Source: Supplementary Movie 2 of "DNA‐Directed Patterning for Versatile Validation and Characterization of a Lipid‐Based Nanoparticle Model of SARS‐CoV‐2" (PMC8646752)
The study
The authors make S-liposomes, lipid nanoparticles carrying the SARS-CoV-2 spike protein on their surface, as a safe model of the virus. They test them on DNA-patterned glass and with living cells that carry ACE2, the receptor that spike binds.

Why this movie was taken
It is part of the live-cell test of the S-liposomes. Human 293T cells engineered to express ACE2 were cultured overnight on poly-L-lysine-coated plates, then incubated with S-liposomes labelled with the fluorescent lipid dye DiO (imaged with a GFP filter in the paper's figure). The only signal described is DiO, shown here in greyscale; no separate marker for cells, membrane or nuclei is mentioned. Single panel, 40x objective, ImageXpress Micro imaging system, one image every 30 min for 4 h (9 frames in the file). No clock or scale bar is visible in the frames supplied.

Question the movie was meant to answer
Where is the liposome fluorescence relative to the cells, and does its distribution or brightness change over time?

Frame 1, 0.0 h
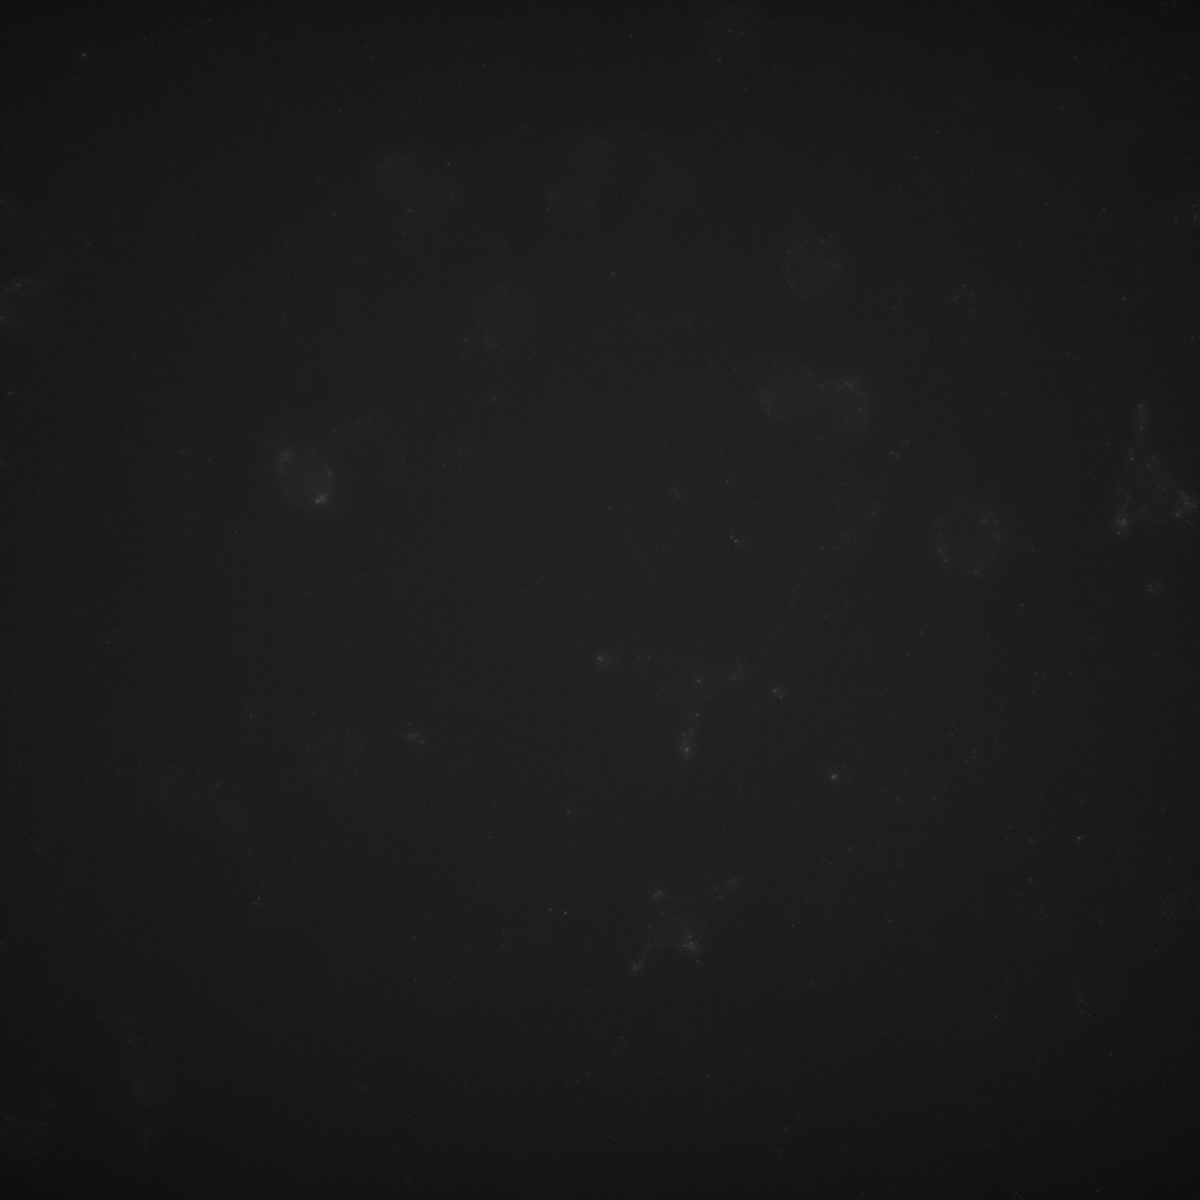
The human 293T cells here display ACE2, the receptor that the spike protein grips, and they are meeting lipid particles that carry spike but no viral genome, so binding and uptake can occur but infection cannot. In SARS-CoV-2 work, spike binding to ACE2 holds the virus at the plasma membrane; it then enters by endocytosis or, if proteases cut spike, by membrane fusion. 293T cells have little of the surface protease TMPRSS2, so endocytosis is the likelier route. DiO sits in the liposome lipid, so it reports where that lipid goes, whether in intact particles or after transfer into cell membranes.

At this first time point, liposomes or their lipid are already associated with some cells, though weakly and unevenly. Rounded cells carry DiO spots around their rims, as expected for particles at the surface, while spread cells carry brighter clusters along their edges and at the tips of their protrusions. Other cells show only a faint, diffuse glow, which could be transferred dye, out-of-focus particles or autofluorescence. Many spots lie away from any visible cell, probably liposomes stuck to the poly-L-lysine, and the background haze probably includes unbound particles in the medium. Widefield imaging cannot separate bound from internalised particles, and this frame alone does not show that ACE2 is responsible.

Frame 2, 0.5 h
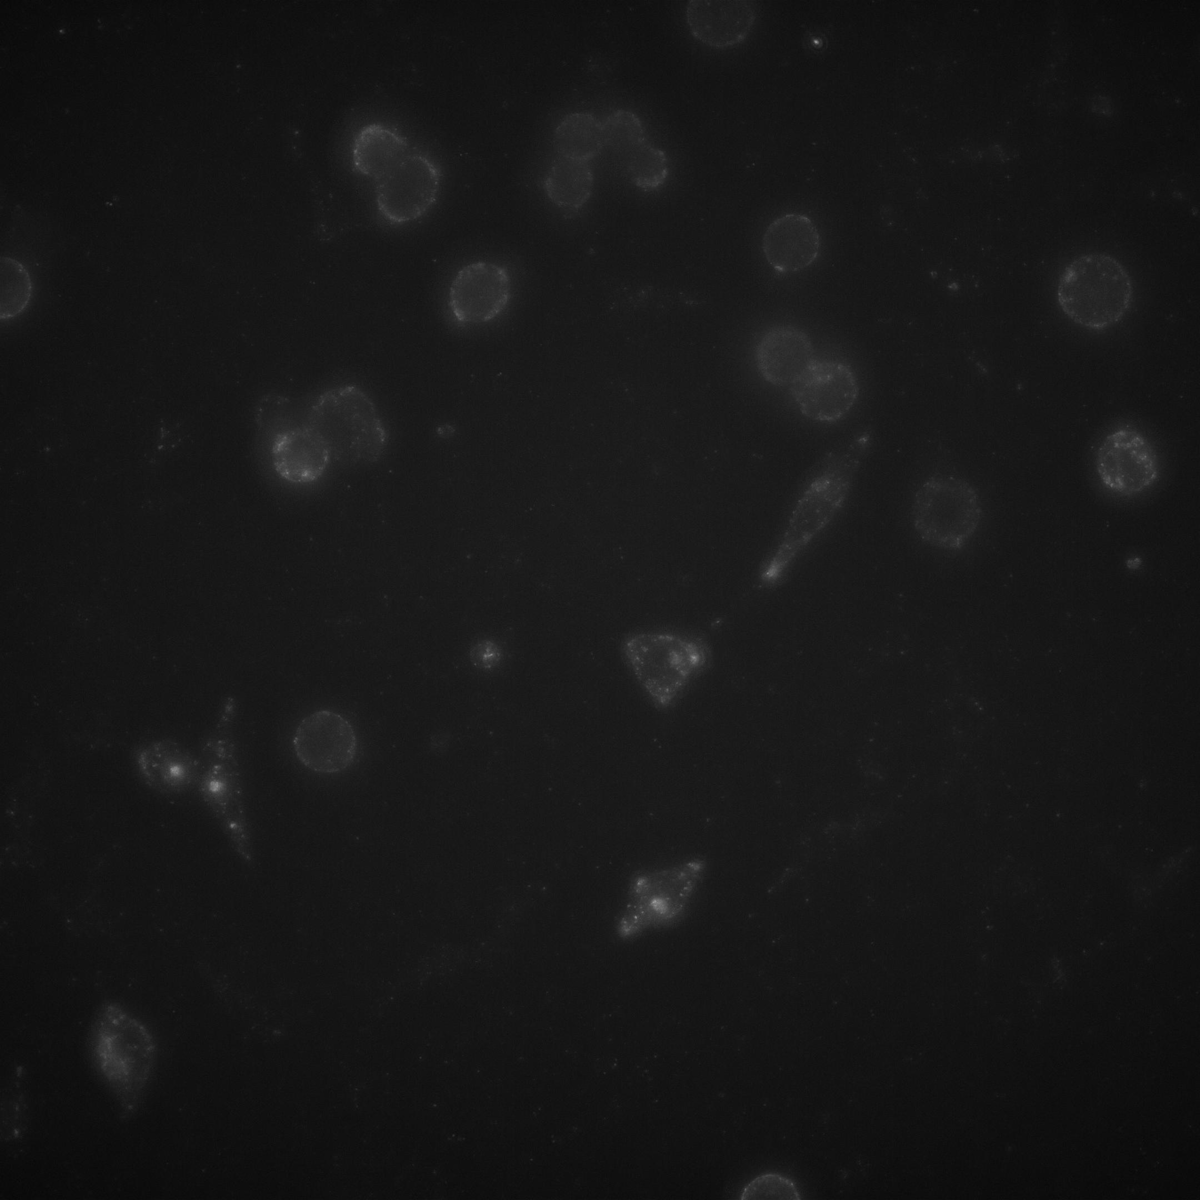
The cells have taken on more S-liposome lipid, and in some of them it may already be moving inward. Most rounded cells now carry a spotted DiO rim, as expected if particles collect on plasma-membrane ACE2, although dye transfer or nonspecific sticking could contribute. Several spread cells, and the round cell of the small touching pair, instead hold scattered spots and one or two larger bright clusters over the cell body. This fits endocytosed lipid gathering in endosomes, probably near the nucleus, and half an hour is long enough for that. Clumps on the upper surface would look similar.

Some spread cells also appear more compact. The triangular cell at the edge of the field is now round and studded with spots, while two branched cells have lost most of their arms, one becoming a compact triangle and the other a diamond, suggesting retraction. The cause is unclear; ordinary 293T movement or handling stress could do it.

Lipid is also landing outside the cells: roughly three times as many DiO spots now lie on the open glass, and faint spotted tracks have appeared there, while the haze has fallen. Particles leaving the medium to stick wherever they touch would explain this, so gain alone does not prove receptor binding. A change of focus toward mid-cell has probably added to the rim gain and arm loss.

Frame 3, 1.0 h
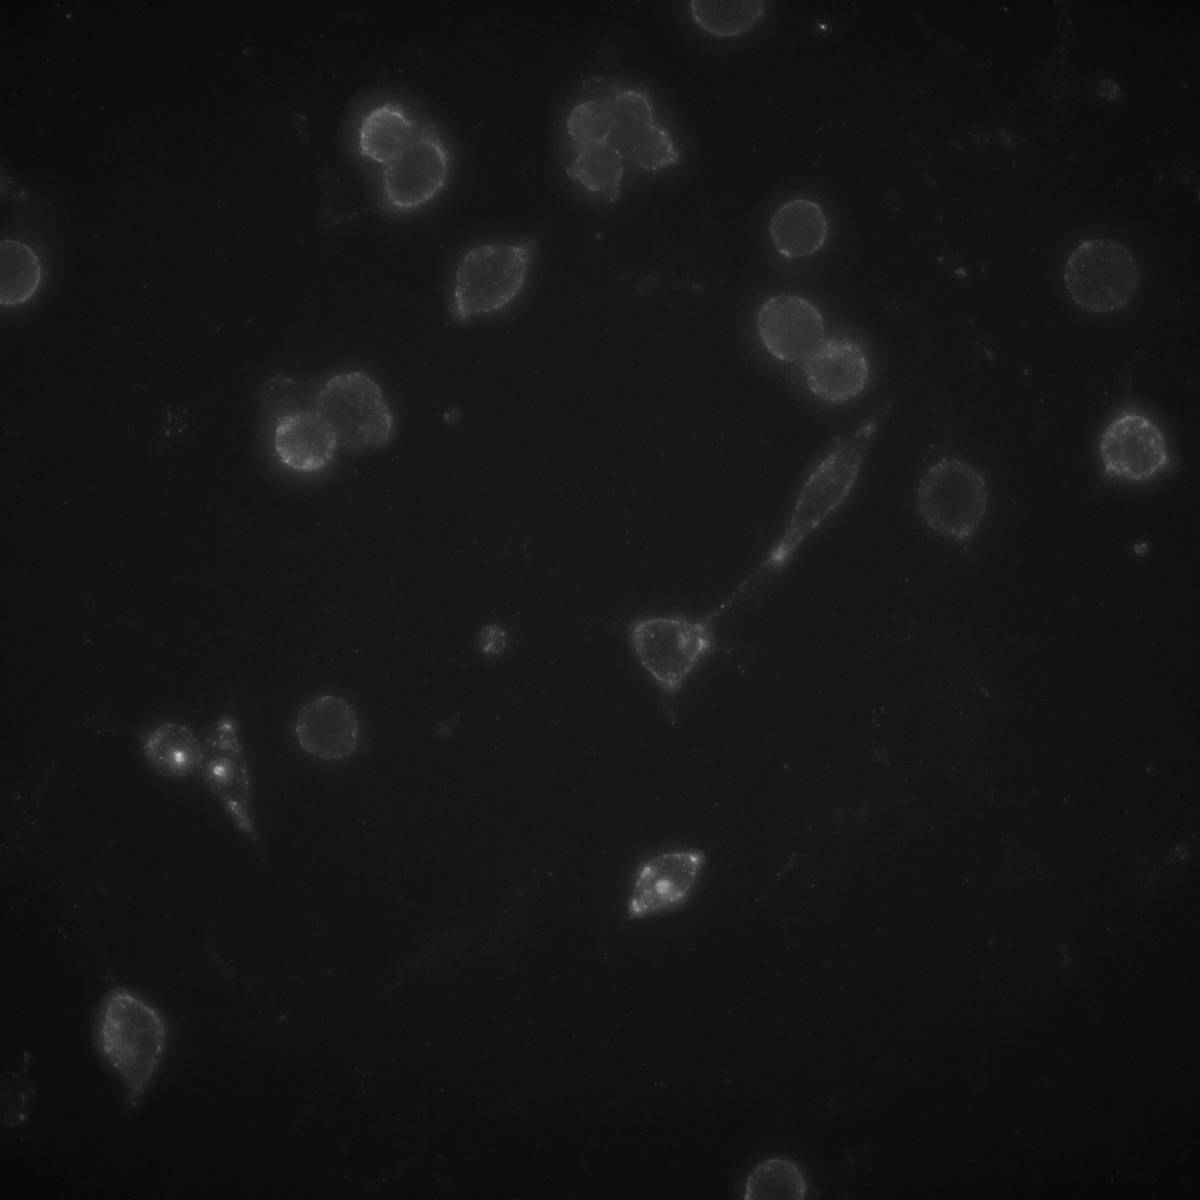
The cells' surfaces are gaining S-liposome lipid: the DiO rims are now brighter and more continuous on many rounded cells, including the touching pairs, and total signal in the well-labelled cells has risen about 1.5- to 1.9-fold, while a few faint round cells barely gained. More particles held at the plasma membrane would do this, and so would DiO passing from bound liposomes into the membrane. Sharper focus probably adds to the change.

In the few cells with a large central cluster, the cluster keeps about the same place and has brightened, most of all in the round cell of the small touching pair. That favours an endosomal store near the nucleus that is still filling over loose surface clumps, but does not prove it, because focus could brighten clusters too. Most other cells remain rim-labelled, so any uptake is uneven.

The cells are also changing shape. One round cell has drawn out two opposite points and enlarged its outline, and the group of four has grown ragged edges, probably early spreading, while a slender cell beside a neighbour has shortened. General retraction therefore no longer fits. A thin, beaded process now visibly links the spindle-shaped cell to the triangular one; a faint dotted line already ran between them at 0 h, so it has probably become better labelled or focused rather than newly grown.

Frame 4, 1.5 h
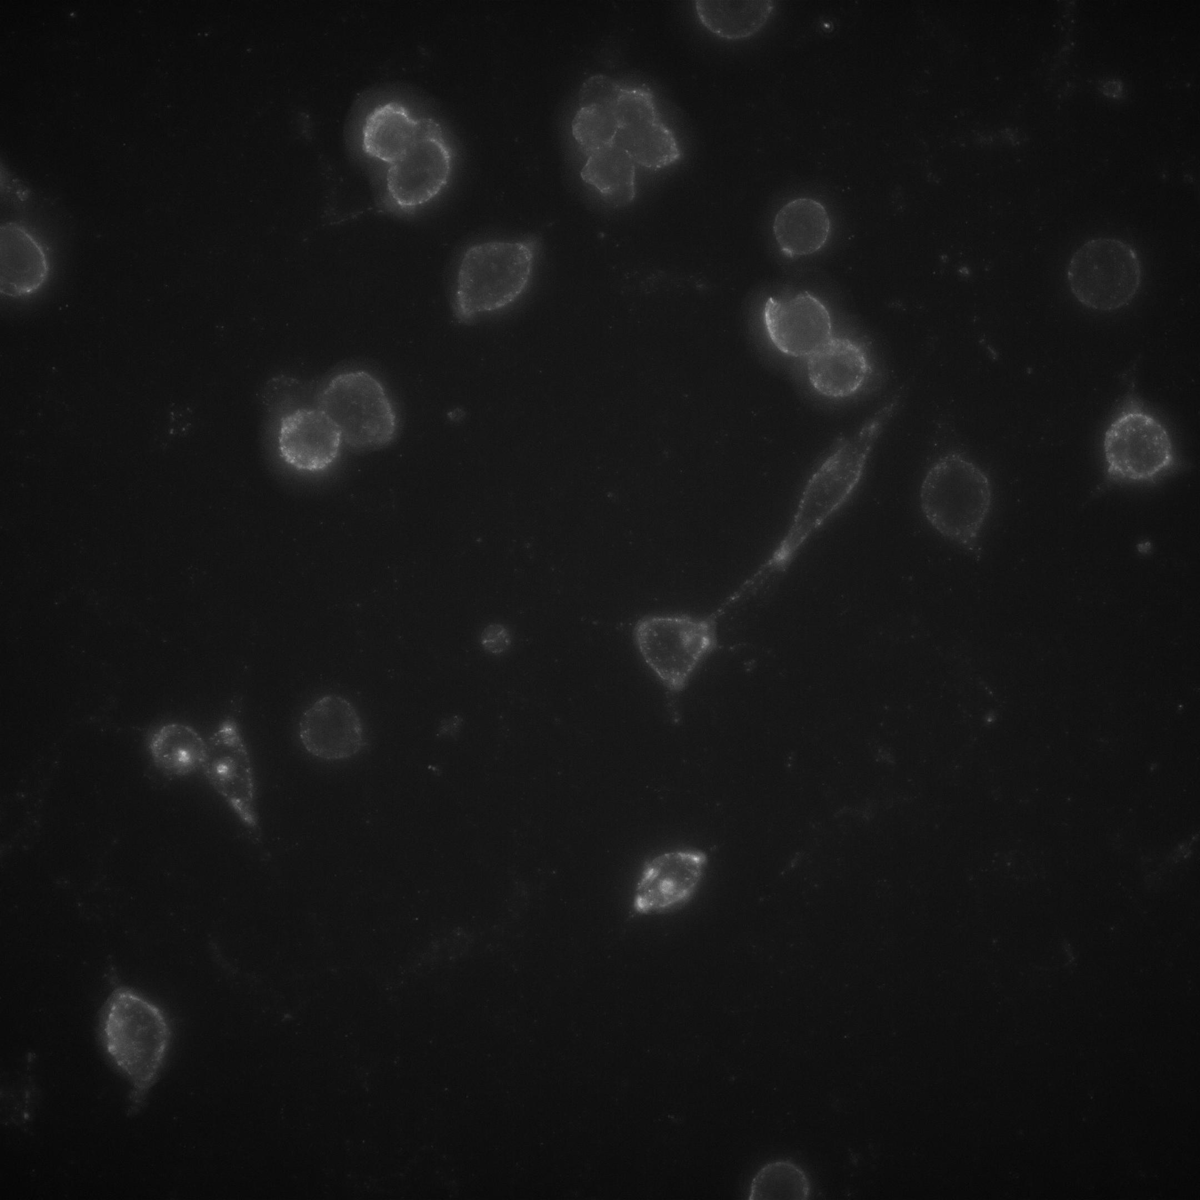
The cells are still loading S-liposome lipid onto their surfaces while actively reshaping them: DiO in most well-labelled cells has risen by a further quarter to a third, though a few faint round cells gained nothing. There is little sign of further inward movement. In the pair above the spindle-shaped cell, the upper cell has thrown up a bright crescent ending in a free tip on its outer side, and its rim is interrupted between that tip and the opposite flank. This is probably a membrane fold or ruffle: folded membrane stacks labelled lipid in the light path, so the sudden local brightening need not mean more S-liposomes bound there. Rims in several other cells look smoother and more continuous, as expected if DiO is spreading through the plasma membrane, though dense particles blurred together would look similar.

The central clusters persist but have not clearly grown, and one in a rounded cell looks slightly dimmer, perhaps from focus or rearrangement.

The spindle-shaped cell has extended and thickened its far tip, and its beaded link to the triangular cell remains. The group of four has closed most of the gap between its cells, which fits neighbours widening their contacts, while the lowest and outermost cells keep pointed outer edges. A dim, rounded body bulges behind its upper left cell, either a poorly labelled fifth cell or a bleb-like extension.

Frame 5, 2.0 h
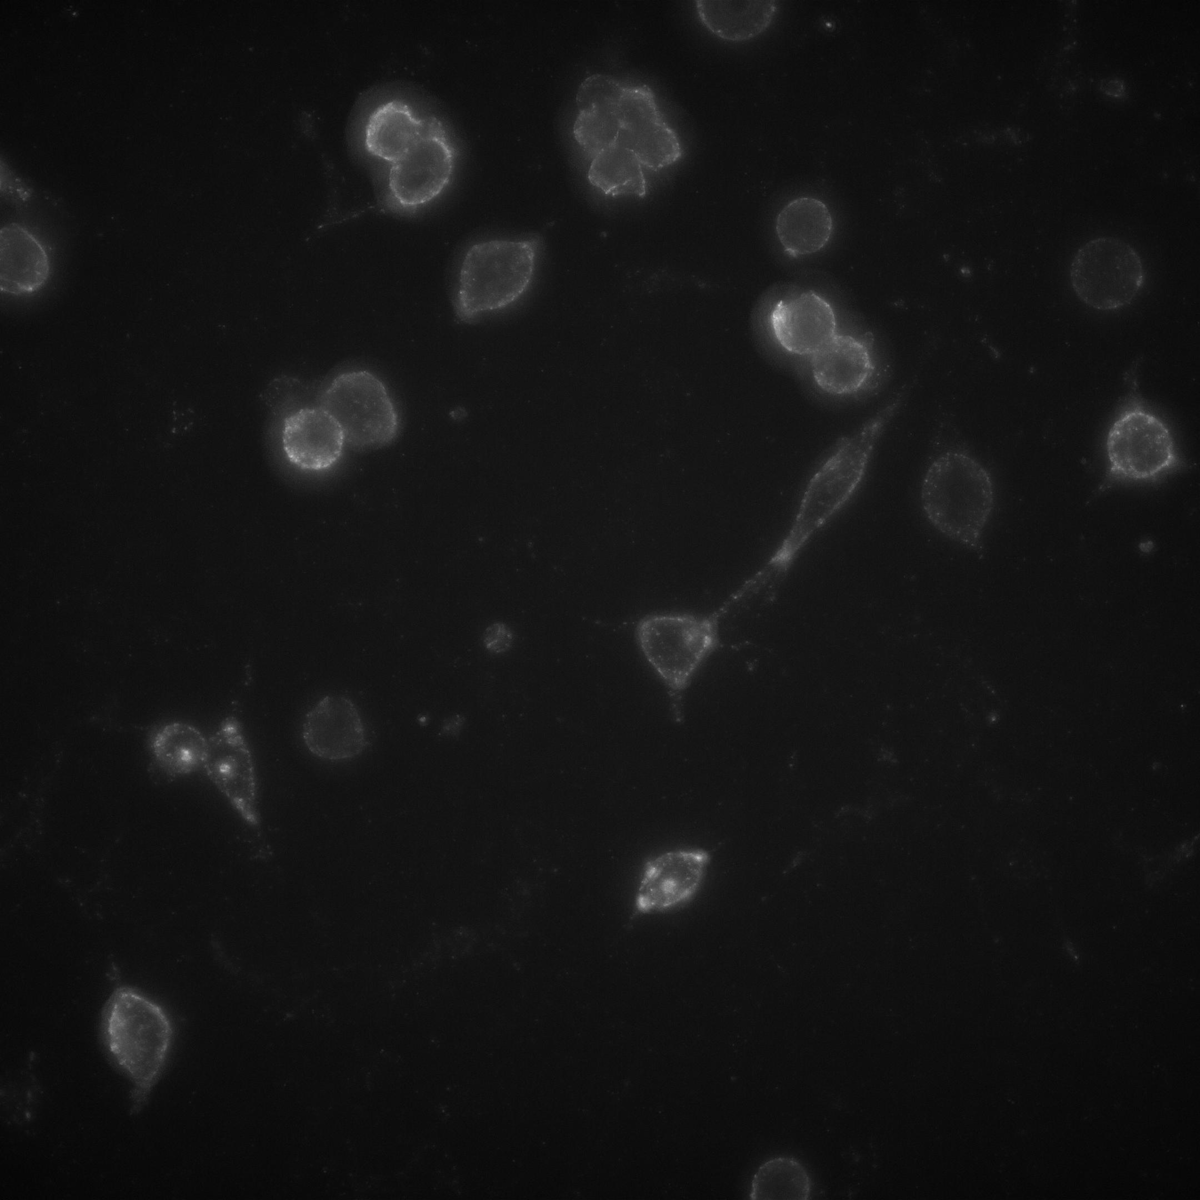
The cells are approaching a steady load of S-liposome lipid, with DiO still mainly at the surface, while local membrane remodelling continues. In the pair above the spindle-shaped cell, the upper cell's thin crescent has become a broader, brighter patch against its flank, about three times larger, while its free tip stays sharp. Total DiO in this cell rose only about a tenth, so most of the patch is probably lipid already on the cell, gathered by a growing fold or drawn to one side; cortical actin could drive either, and a slight turn of the cell could look similar. The lowest cell of the group of four now carries sharp, bright creases joining its pointed outer edges, so folding there is continuing. The dim, rounded body behind the group's upper left cell has grown more prominent.

Most well-labelled cells gained only about 5 to 20% this time, less than in the previous half hour, so net lipid gain at the surface is slowing. The central clusters keep their places without clear growth. This fits a retained endosomal store, but says little about turnover, because slow uptake balanced by recycling would look the same. The beaded link between the spindle-shaped and triangular cells persists, and a second, fainter spotted strand now runs beside it.

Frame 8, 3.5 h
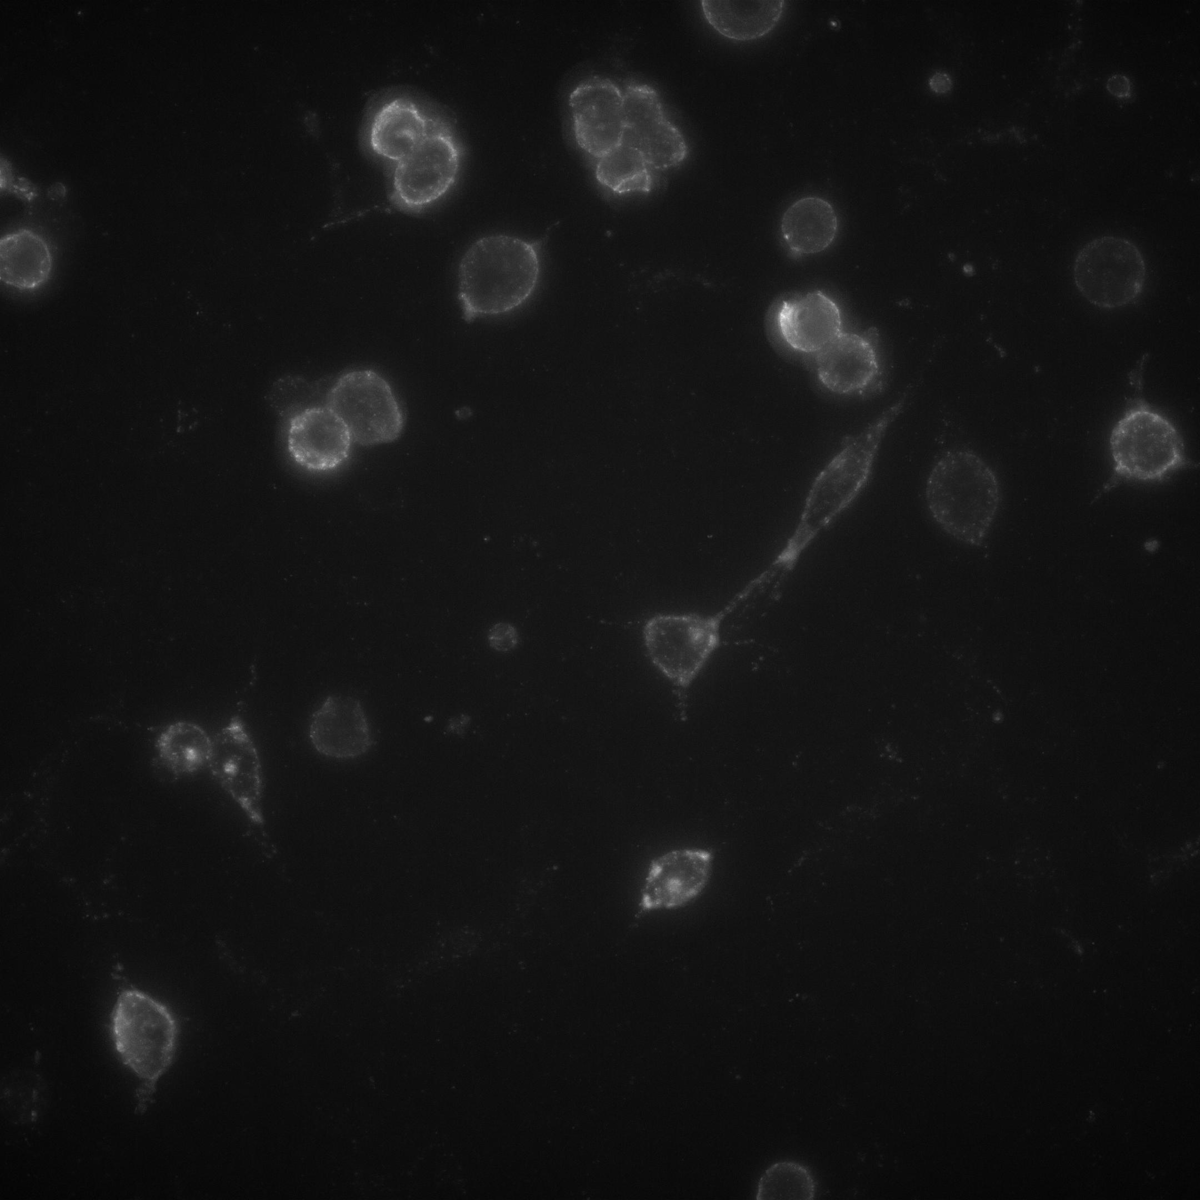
The cells have reached a near-steady DiO load, mostly at their surface, while one of them rounds up. The two-pointed cell below the group of four has largely pulled in its points, leaving a small tuft at one end and a fine thread at the other. These are probably retraction fibres, so its elongation did not lead to full spreading. Loss of adhesion or preparation for mitosis could cause this, but no division is visible.

The bright flank patch above the spindle-shaped cell has widened further although that cell's total DiO has not risen, which favours lipid redistributing within the cell over new binding. The creases on the group of four's lowest cell persist. Single ruffles usually last minutes, so stable folds, or repeatedly renewed ones, now look more likely than one ruffle. In the same group, the dim, rounded body has merged in outline with the upper left cell and gained a bright outer rim. A fifth cell moving into view or acquiring label, or an extension of the first cell whose membrane has caught up in labelling, would both fit.

That group and the topmost pair have gained about a tenth more DiO, while most other cells are level or slightly down. The central clusters stay in place, and three of the four followed are about a tenth dimmer; bleaching, focus or lipid turnover could explain that. The upper cell of the topmost pair now shows an internal bright arc, which could be endocytosed lipid or an overlying fold.

